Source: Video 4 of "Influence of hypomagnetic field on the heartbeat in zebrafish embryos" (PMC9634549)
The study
The authors raise wild-type (AB) zebrafish embryos at 23°C from 2 h post fertilization, either in the normal geomagnetic field (51.7 µT) or in a hypomagnetic field (close to 0 µT) made with Helmholtz coils, under a 16 h light/8 h dark cycle or constant light. They follow survival, body form and heart activity.

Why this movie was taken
The file has no caption of its own. The text refers to the supplementary videos as examples of embryos exposed to the hypomagnetic field, so this is most likely one of them; the lighting mode and exact age are not stated. It is a single panel of one animal in transmitted light, greyscale, with no stain or fluorescent marker. The paper's heart recordings were made without anaesthetic, on a light microscope at 100 frames per second; whether this file keeps that rate is not stated. No clock or scale bar is visible in the first and last frames.

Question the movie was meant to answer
What do the body form, and any heartbeat or movement that can be seen, look like in a zebrafish that developed under this magnetic condition?

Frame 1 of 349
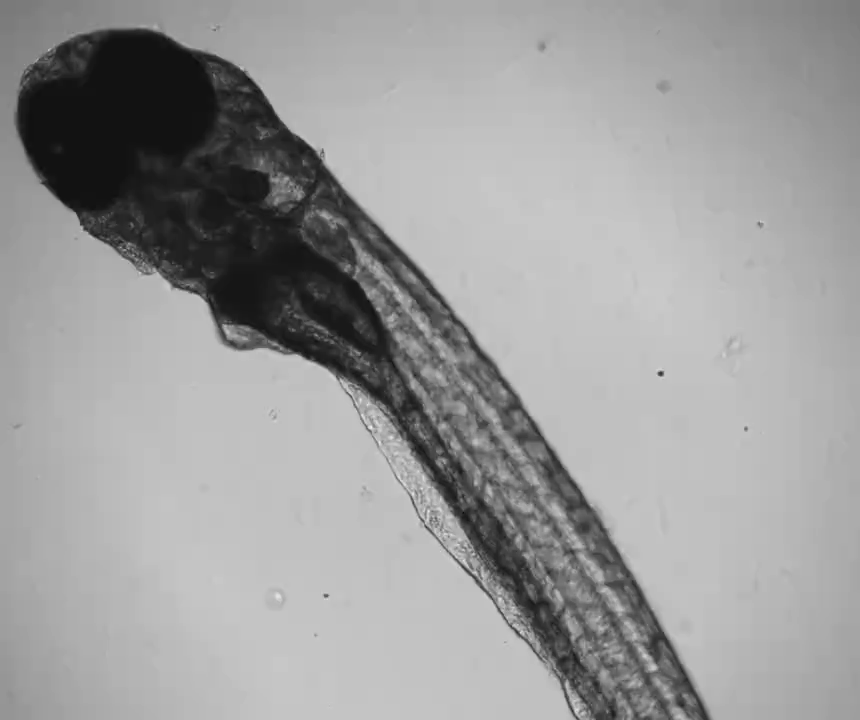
This is a hatched zebrafish larva whose two-chambered heart should lie ventrally, between the gill region and the front of the belly. In zebrafish, pacemaker cells at the inflow end of the atrium trigger a wave of contraction that passes through the atrioventricular canal to the ventricle, driving blood to the gill arches, head and trunk. Because small larvae also take up oxygen through the skin, they can survive for days with a weak heart. The experiment asks whether development in a near-zero magnetic field alters body form, heartbeat or movement, though one animal without a matched control cannot show cause.

The larva is well past organ formation: its eyes are heavily pigmented, segmented muscle fills the trunk along the notochord, and the gut runs back above a thin ventral fin fold. No large rounded yolk remains, so it has probably used most of its maternal reserve. The dense belly mass probably combines liver, gut, remaining yolk and perhaps the swim bladder. The trunk bends gently toward the belly, which could be posture or a mild axial defect. A clear pocket bulges below the belly, possibly loose fin fold or slight fluid accumulation. Opaque tissue hides the heart chambers, and a single frame cannot show whether they beat.

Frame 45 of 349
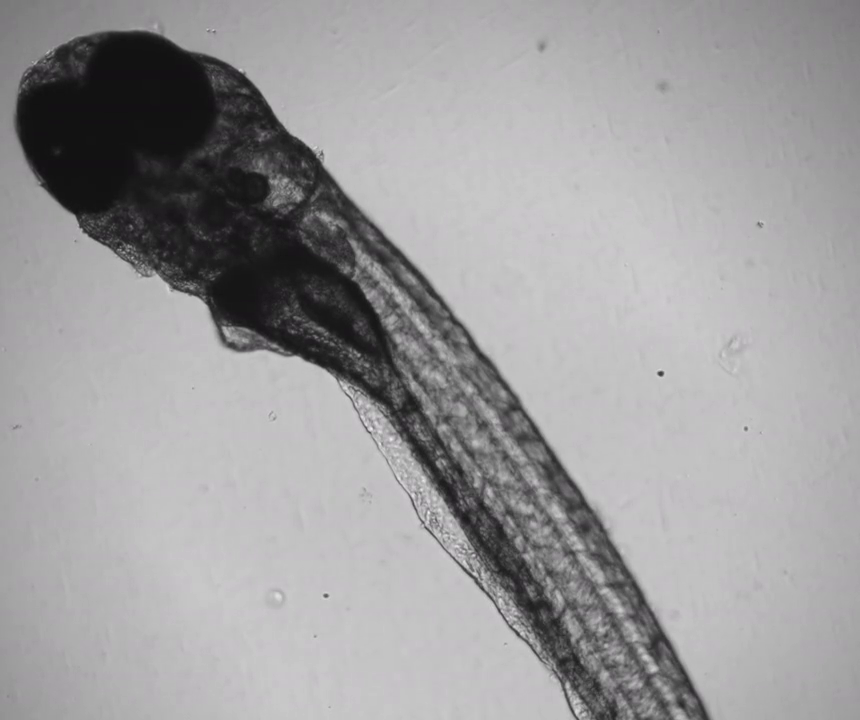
The larva is at rest, but its heart is beating. At the rear of the throat, just against the dark front of the belly, a small patch of tissue brightens briefly and darkens again twice, starting near frames 19 and 36, as a chamber squeezes and refills. The opaque belly itself hides any deeper motion. Two beats 17 frames apart would mean nearly 350 per minute at 100 frames per second, above the 325 per minute reported for zebrafish embryos even at 35°C (PMC7005164), so this file probably does not keep that rate and its seconds are uncertain.

Blood is also moving: once the picture sharpens, after about frame 20, a fine pattern slides headward along the large vein under the notochord. The trunk muscle produces no bend or twitch and the jaw holds still; unanaesthetised larvae normally pause between swimming bouts. The body has only begun a slow pivot of about a tenth of a degree. Behind the eye, the clear ear capsule holds a dark, lobed body, probably overlapping otoliths, the mineral masses used for balance and hearing; its clearer outline reflects improving image quality, not growth.

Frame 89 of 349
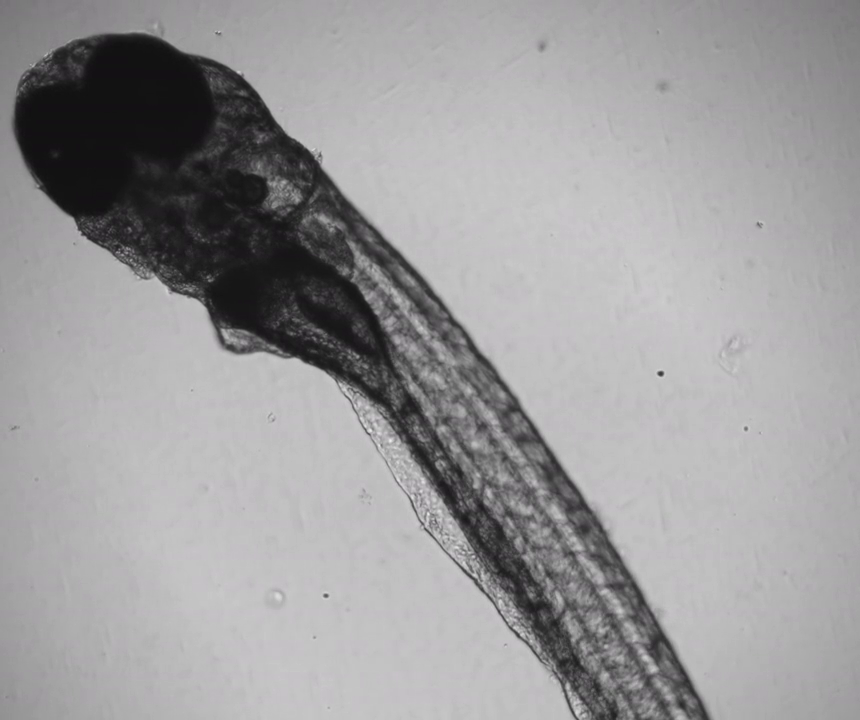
The larva makes no active movement while its heart beats three times, starting near frames 53, 71 and 88. The beat shows as a short brightening of the rear throat beside the belly, and a patch slightly further forward dims during it and brightens several frames later. If brightening means dark blood leaving a chamber, this is probably the atrium emptying first and the ventricle after it. The even spacing, about 17 frames, indicates a steady pacemaker.

The circulation is working: blood streams headward in the large trunk vein, and faster streaks run tailward in the aorta just above it. The whole body pivots slowly, by about 0.2°, with the head and trunk turning together and the curve unchanged, so no swimming contraction drives it. Loose particles in the water beside the fish creep along too, while specks fixed to the dish stay put, so slow water movement is probably carrying the animal. The jaw and gill covers make no visible breathing strokes; larvae this small can rely largely on gas exchange through the skin. The outline of the clear pocket under the belly stays constant.

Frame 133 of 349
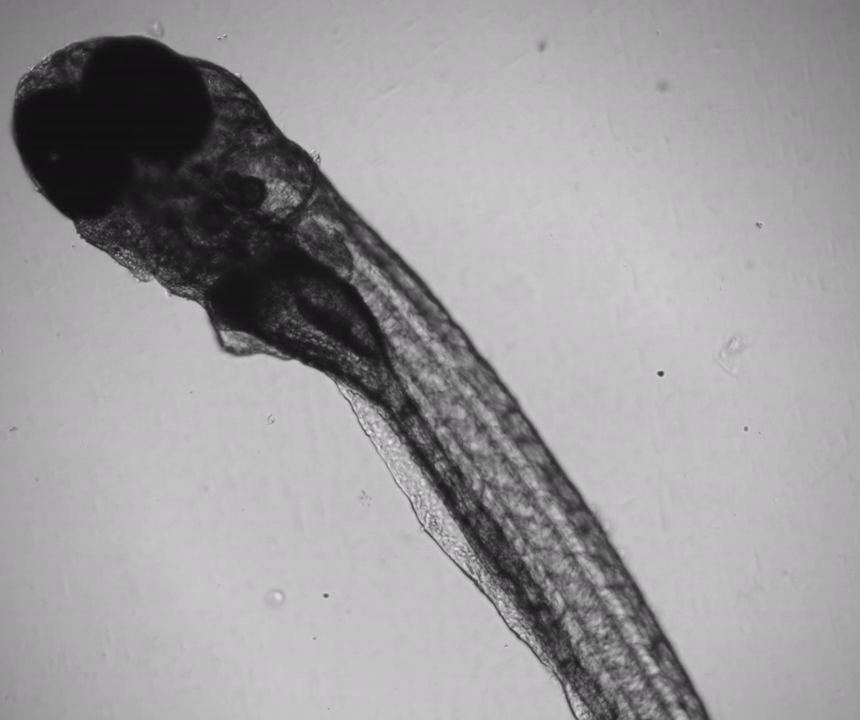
The larva stays quiet while its heart keeps the same rhythm, with two more beats starting near frames 105 and 123. Each squeeze again flashes at the rear of the throat against the belly. The ventral body wall hardly moves with it, because so small a heart shortens beneath firm tissue; the beat is therefore easy to miss from the outline alone.

Blood flow is plain along the trunk. In the aorta, cells stream tailward about three times as fast as the return stream creeps headward in the vein below it, as expected when one narrow, high-pressure vessel supplies a slower venous return. In the clear pocket under the belly, several small bodies, probably blood cells, travel in single file away from the heart end, so the pocket holds a perfused channel and is not just static fluid.

The body pivots by a further 0.2°. Displacement is greatest at the snout and falls toward the tail, yet the trunk curve does not change, so the head is not bending on the trunk. Nearby particles creep as well, making passive drift more likely than muscle activity. The eyes and otoliths move with the head, and no separate eye movement can be made out.

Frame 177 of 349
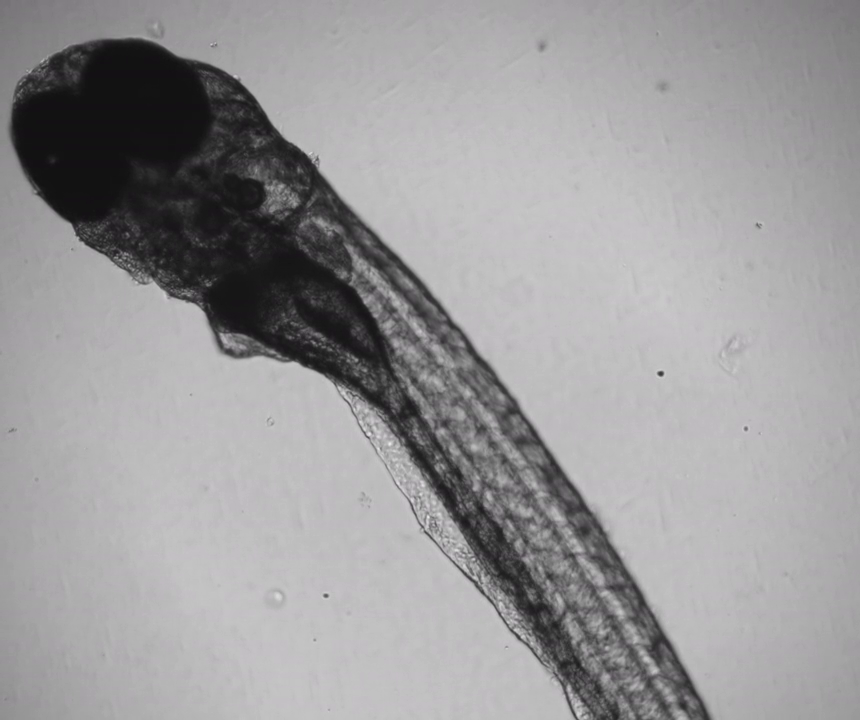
The larva still shows no active movement outside its heart, which beats three more times, starting near frames 140, 158 and 175. The interval between beats varies by only a few tenths of a frame, so there is no sign of a dropped beat. Blood keeps flowing tailward in the aorta and headward in the vein.

In the clear pocket under the belly, a small body, probably a blood cell, enters at the heart end near frame 150, advances, and then slows almost to a stop by about frame 172. Flow in so narrow a channel can falter for a single cell even while the heart beats regularly, so this does not indicate failing circulation.

The whole body continues the same slow pivot, another 0.2°, without springing back or changing its curve. Loose particles beside the throat and belly drift with it, so slow water movement is probably carrying the animal. The jaw, gill covers and eyes make no movement of their own.

Small lumps roughen the skin under the jaw and throat, and the head tissue looks granular and opaque. These could be loosening skin cells in an unhealthy larva, or just attached debris and thick, pigmented tissue. The beating heart rules out death, and the lumps do not establish a magnetic effect.

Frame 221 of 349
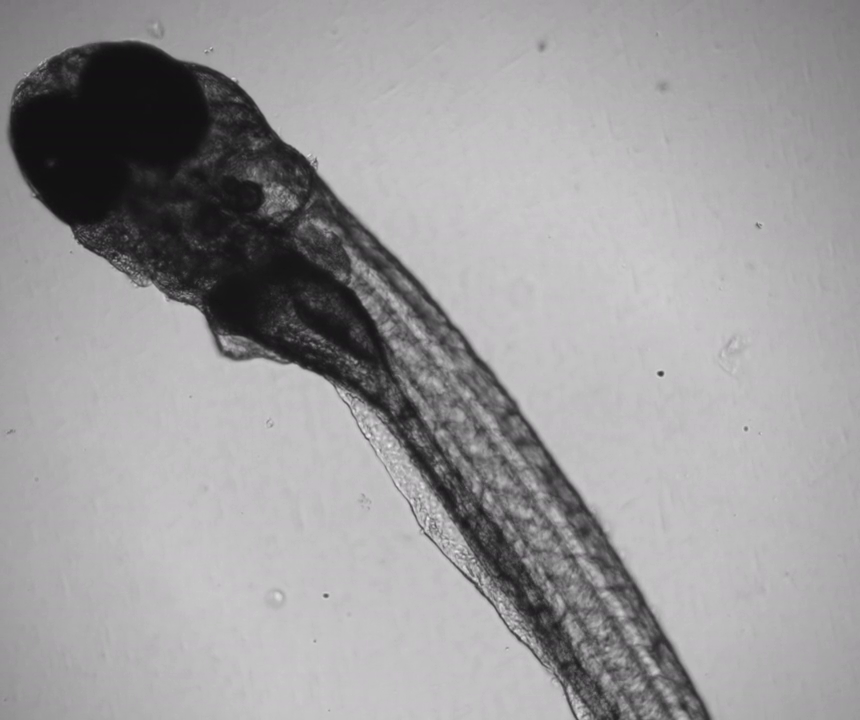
The larva makes no movement of its own apart from its heartbeat, which continues on schedule with two beats starting near frames 192 and 210. Blood still streams tailward in the aorta, at three to four times the speed of the headward stream in the vein. The cell stalled in the pocket under the belly stays almost still until about frame 204, then moves on away from the heart end, so the channel was not permanently blocked.

The body pivots by another 0.2°, gradually and without recoil. The belly and trunk turn with the head, by less toward the tail, so the animal swings as one piece and the trunk curve is unchanged. Specks near the throat and belly drift along, which supports passive carriage by slow water movement over a twitch. A resting larva may simply tolerate so gentle a displacement, so the lack of correction says little about muscle tone.

The jaw makes no stroke. The rounded bumps under the throat travel with the skin and do not shed, so they are attached to it, whether as loosened surface cells or adhering debris.

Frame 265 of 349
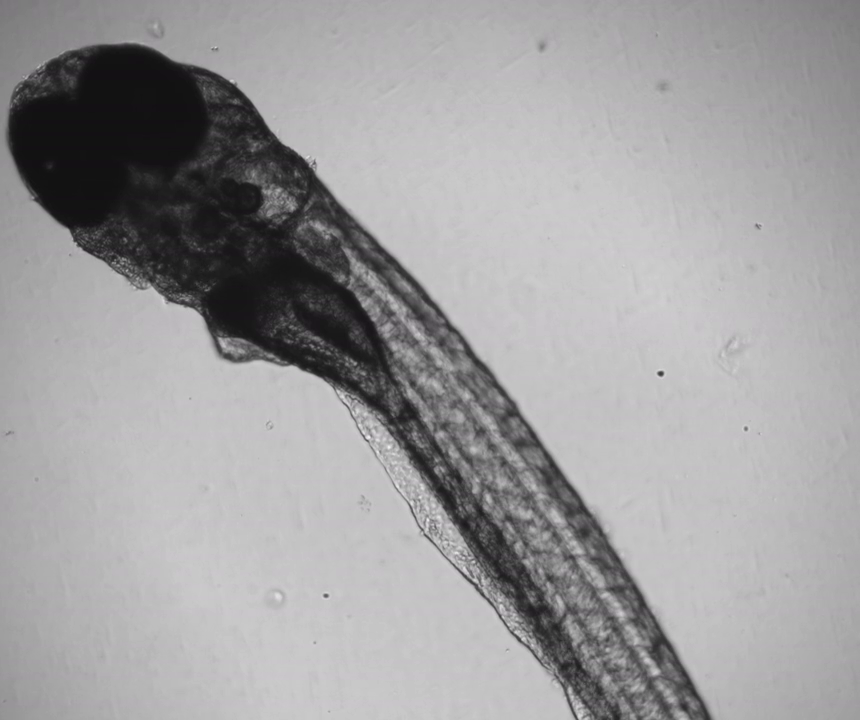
The larva rests and moves only passively, while its heart beats three times, starting near frames 227, 244 and 262. The spacing is again about 17 frames, so the rhythm is steady. Aortic blood streams tailward and venous blood returns headward, and fresh single cells now enter the pocket under the belly and pass through without stalling.

The body pivots by nearly 0.2° more, with the head, belly and trunk turning together and the curve preserved. Several loose specks beside the throat and belly drift with it, so slow water movement remains the likeliest cause. A tiny pair of particles behind the eye, just off the head, behaves differently: it spins and wanders back and forth, probably by random jostling or its own motility, so it is a poor guide to water flow.

In the ear, the overlapping rounded otoliths keep their places relative to the head. The jaw makes no stroke, and the throat wall hardly moves with each beat.

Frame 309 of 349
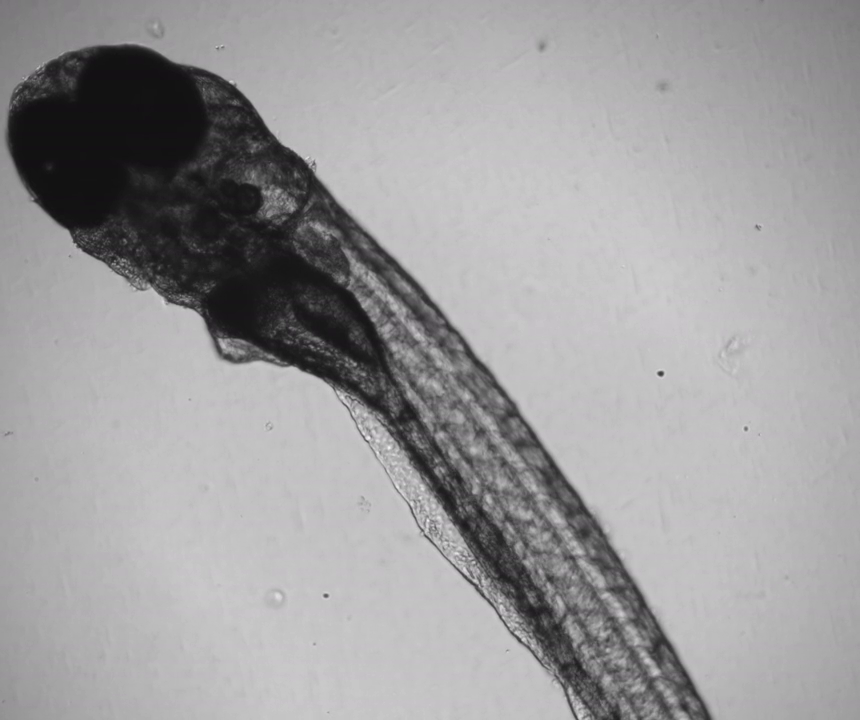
The larva's passive pivot has slowed: the body turns by less than 0.1° over this interval, under half its previous rate. The loose specks beside the throat and belly slow at the same time, which fits an animal being carried by water that is coming to rest. The tiny particle pair off the head keeps wandering independently, so it says little about flow. The trunk muscle makes no bend or twitch, the jaw makes no breathing stroke, and the eyes and otoliths keep their positions within the head.

The heart beats on, starting near frames 279 and 297, at the same spacing as before. The slowing of the body therefore has nothing to do with the heart. Streaks still run tailward in the aorta and headward in the vein, and several probable blood cells cross the pocket under the belly in quick succession, so perfusion there varies from moment to moment while the heart rate does not. The dark front of the belly shows no beat of its own; the moving chambers lie just ahead of it.

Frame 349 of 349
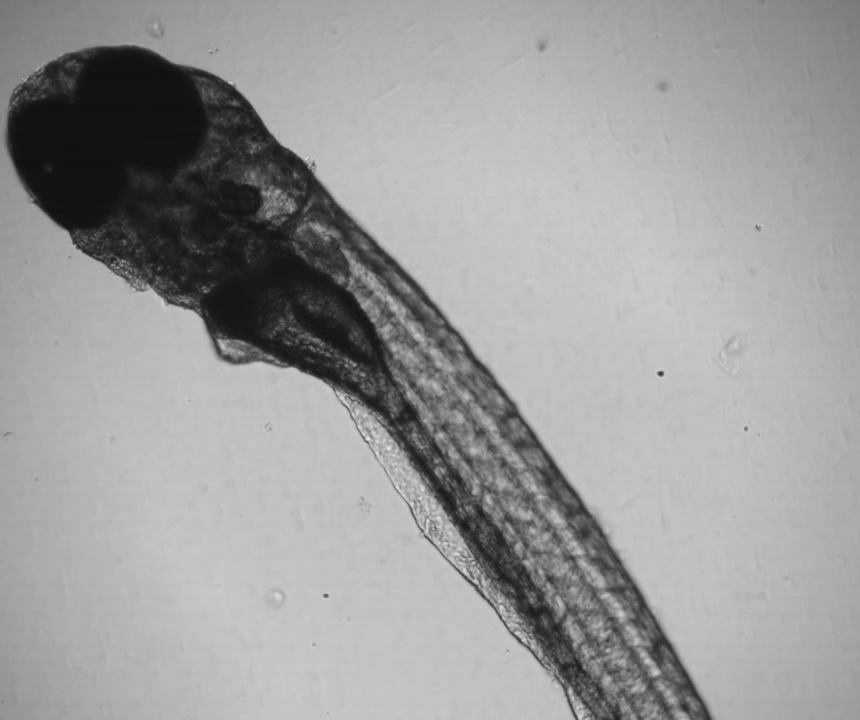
The larva ends the movie alive and at rest. Its heart starts beats near frames 314 and 331 and is beginning another at the last frame, giving about 20 beats in the recording, almost perfectly even at 17.4 frames each. At 100 frames per second that would be about 345 per minute, faster than the 325 per minute reported for zebrafish embryos at 35°C (PMC7005164), so the file's seconds should not be trusted. If it plays in real time at about 30 frames per second, the rate would be near 104 per minute, a plausible value at 23°C, but this is a guess.

Blood still streams tailward in the aorta and headward in the vein, and probable blood cells pass through the pocket under the belly. The trunk muscle makes no bend, the jaw no stroke, and the eyes and otoliths keep their places within the head; the passive pivot continues only faintly. The trunk curve, the pocket and the roughened throat skin persist. They might be mild defects, but the steady heartbeat and flowing blood argue against a moribund animal. Without a matched control, none of this can be assigned to the magnetic field.

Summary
A zebrafish heart pumps when pacemaker cells at the atrial inflow trigger a wave of contraction through the atrium, then the ventricle, sending blood to the gill arches and body. Small larvae also take up oxygen through the skin, so a weak heart need not kill them at once. This larva has completed its main organ formation: it has pigmented eyes, ears with otoliths, segmented trunk muscle and a gut, and no large yolk remains. Its heart beats throughout, at the rear of the throat just ahead of the dark belly: about 20 beats, evenly spaced at 17.4 frames. A rear patch brightens first and a front patch several frames later, probably the atrium emptying and then the ventricle. Blood streams tailward in the aorta, three to four times as fast as it returns headward in the vein below, and flicker in vessels crossing the muscle segments suggests they are perfused too. Its muscles produced no twitch, jaw stroke or swimming bend. The whole body pivoted slowly, by about 1.2° in total and mostly before frame 265, without changing its curve; loose particles drifted and slowed with it, so water probably carried it.

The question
The movie answers it largely for this one animal. Body form is shown directly: frames 1, 89, 177, 265 and 349 show well-developed organs, a persistent gentle ventral curve and a clear pocket below the belly. The curve may be a mild defect or posture. The heartbeat is regular, with no dropped beat, and it drives blood through the aorta and vein. The rate per minute is unknown, because 100 frames per second would give about 345 per minute, above the 325 per minute reported for embryos at 35°C (PMC7005164); real-time playback near 30 frames per second would give about 104. Active movement is absent, though a resting larva can pause this long. One animal without a matched control, and with its exposure only inferred, cannot show a magnetic effect.

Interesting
First, the heart completes a beat in fewer frames here than in two companion movies, where a beat takes about 22 and 26 frames. If all files share one frame rate, this larva's heart is faster, perhaps through age, temperature or lighting; I am confident of the spacing but not of the cause. True frame rates, ages and conditions for each file would settle it.

Second, the belly is narrow, little yolk remains, and no clearly inflated swim bladder can be identified. The larva may have exhausted its reserves or failed to fill the bladder. I am moderately sure of the slim belly, but unsure about the bladder, which dark tissue could hide. Known age and feeding history, side-view imaging and a neutral-lipid stain would test this.

Third, the pocket under the belly carries probable blood cells in single file away from the heart end, and one nearly stalled between about frames 172 and 204 while the heart beat normally. The pocket could be a folded pectoral fin or loose body wall with a vessel in it; mild swelling around such a vessel is also possible. I am confident of the moving bodies, but not of the structure. A vascular or red-cell reporter line viewed from the side, with matched controls, would identify it.

